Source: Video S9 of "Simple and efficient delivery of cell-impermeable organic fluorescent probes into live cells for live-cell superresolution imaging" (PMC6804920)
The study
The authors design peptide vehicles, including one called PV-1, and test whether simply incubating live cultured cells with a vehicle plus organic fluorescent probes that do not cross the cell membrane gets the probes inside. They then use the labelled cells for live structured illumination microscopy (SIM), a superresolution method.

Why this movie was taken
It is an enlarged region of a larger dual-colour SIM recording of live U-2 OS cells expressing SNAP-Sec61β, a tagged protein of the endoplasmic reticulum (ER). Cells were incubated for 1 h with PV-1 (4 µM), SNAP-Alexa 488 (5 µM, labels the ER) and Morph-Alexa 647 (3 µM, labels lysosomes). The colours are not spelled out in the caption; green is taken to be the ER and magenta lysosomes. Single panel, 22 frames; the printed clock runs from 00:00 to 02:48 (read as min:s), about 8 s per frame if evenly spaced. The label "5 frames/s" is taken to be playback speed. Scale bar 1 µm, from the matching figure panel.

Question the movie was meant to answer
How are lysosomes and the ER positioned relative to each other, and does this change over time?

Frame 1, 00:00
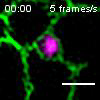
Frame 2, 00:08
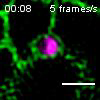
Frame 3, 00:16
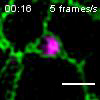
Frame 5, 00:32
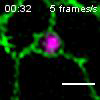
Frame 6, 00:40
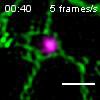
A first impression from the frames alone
The ER mesh holding the lysosome keeps being rebuilt and never closes, while small empty meshes next to it vanish within one or two frames. Frames: in all 22 frames the lysosome lies within an ER enclosure. This passes through ring, teardrop, polygon, box, triangle and tall loop, and tightens to about lysosome size at 01:12 and 02:32 before reopening. Small empty meshes against it (after 00:16, 00:40, 00:56, 01:20 and 02:00) are gone 8-16 s later. No tubule is clearly seen sweeping across the lysosome, although walls and junctions move by 0.2-0.6 µm. Established: ER tubules are under tension and closed polygons shrink and disappear by ring closure. Inference: the lysosome may act as a plug that stops its polygon collapsing, so organelles would help set ER mesh lifetime and topology. Lasting enclosure despite repeated opening and reconnection could also mean that contacts recapture the membrane. The empty meshes are smaller than the occupied one, which could explain the difference without any role for the lysosome.

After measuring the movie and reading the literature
One parked lysosome's ER ring outlasts empty neighbours
One nearly stationary lysosome stayed inside the same small ring of endoplasmic reticulum in all 22 frames (nearly three minutes), while none of the nine empty rings of similar starting size in the same cell stayed small and intact that long, although some lasted one to two minutes and nothing shows that the lysosome was what kept its ring open.

The ER is a net of tubules under tension: small loops tend to shrink and vanish while new tubules split large ones. The first reader saw that one lysosome's loop kept changing shape but never closed, while small empty loops beside it vanished almost at once, and suggested that the lysosome acts as a plug.

The test that would decide this, taking the lysosome out of its loop, cannot be run on these movies. The test that can be run, matching empty meshes for size, supports part of the observation and contradicts part.

S9 is an exact crop of S8, so I segmented the whole recording. The occupied mesh was closed in 22 of 22 frames, between 0.19 and 0.52 µm2. Nine empty meshes of matched size were present at frame 1. Required to stay small, none of the nine reached the end at any of three overlap thresholds, whereas the occupied mesh did at all three. Lysosome-free points that began tightly enclosed had mostly lost their enclosure within 8 s.

Against the claim, four of the nine empties lasted 11 to 18 steps, and with a lenient rule that lets meshes grow, four reached the end. So small empty meshes do not all vanish in one or two frames. The meshes the reader named are mostly too small or too fringed to measure. Only 12 of 49 losses were collapses into wall; most were absorbed into larger meshes. A plug would prevent only collapse.

Other lysosomes are mixed. In S8 a second is ringed in 19 of 22 frames and a third in about 7. In S10, the only independent movie measured, one is ringed in 20 of 20. Another S10 lysosome leaves its ring, and the ring is gone in that frame: one event, order unresolved at 8 s.

Seen: one parked lysosome's mesh outlasted nine matched empties as small meshes in one cell. Untested: whether the lysosome caused it, and whether by tethering or by blocking. It may be parked where the ER is pinned anyway, and the authors chose it because it was trapped.

They already report such lysosomes as 'tightly surrounded and trapped' by ER (Fig. 4i), without lifetimes or empty controls; the supplement passages and correction add nothing on this. The nearest paper opened, PMC11494354, models pinning to organelles as lengthening polygon survival. What is left as new is a small size-matched comparison.

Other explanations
1. Shared anchor or selection: the lysosome is parked where the ER is pinned anyway, or was shown because it stayed caged. For: position sd 0.06-0.07 µm; moving lysosome 3 lacks a stable ring; authors present S9 as the trapped class. Against: ring walls themselves move; the S10 ring is lost on departure, but that is one event with order unresolved at 8 s. About 0.35.
2. Tracking and size artefact: empties lose identity through gaps, fringes and merging, while the lysosome fills much of its ring and raises overlap. For: 36/49 losses go to larger meshes; lenient rule keeps 4 of 9 to the end. Against: 0 of 9 stay small at any threshold; static-point test uses no tracking. About 0.15 as the whole cause; certainly part of it.
3. Opening and recapture by contacts between frames: cannot be tested at 8 s; no clear opening in 22 frames. Compatible with the best guess, not needed.
4. Tubules above or below that only look like a ring: one plane, cannot be excluded. About 0.05.

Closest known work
PMC11494354 (passages opened), nearest: the ER as an active liquid network. Loops under tension shrink and vanish, polygon survival depends on area, and pinning to static structures or other organelles is modelled to slow the network and lengthen polygon survival. Same principle; pinning there is simulated and no lysosome-occupied mesh is measured.
PMC6804920 (source, opened): same enclosure, called trapped; no lifetimes or empty controls.
PMC8302662 (passages opened): protrudin-bearing ER tubules wrap neuronal lysosomes, with stable contacts; no mesh lifetimes.
PMC8355327 (passages opened): ER tubule dynamics and organelle contacts; no occupied-mesh survival.
Guo 2018 (Cell) was met only as a citation and not read; it could contain related observations.
Left as new: a size-matched occupied-versus-empty lifetime comparison, resting on one lysosome.

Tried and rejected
First watershed over-split the occupied mesh and drew false lines across large meshes; replaced with saddle merging and bleed-through subtraction. Fringe metric uninformative. First ray test gave no output, probably a time-out; rerun in a check. The S10 bright lysosome scored 20/20 but is not counted: it has strong green signal and by eye is not ringed at first. The S10 right-hand track drifts towards the bright one and its scores are not used. S8 lysosome 3 tracking is unreliable once it dims and leaves. Unbounded chains can relay into much larger meshes, hence the area-bounded rerun. Bounded at 0.07-0.6 µm2, lysosome 2 falls one step short of the end at IoU 0.3 and 0.4. Wall threshold was not varied. A fourth S8 lysosome (upper right) and S4 were not segmented.

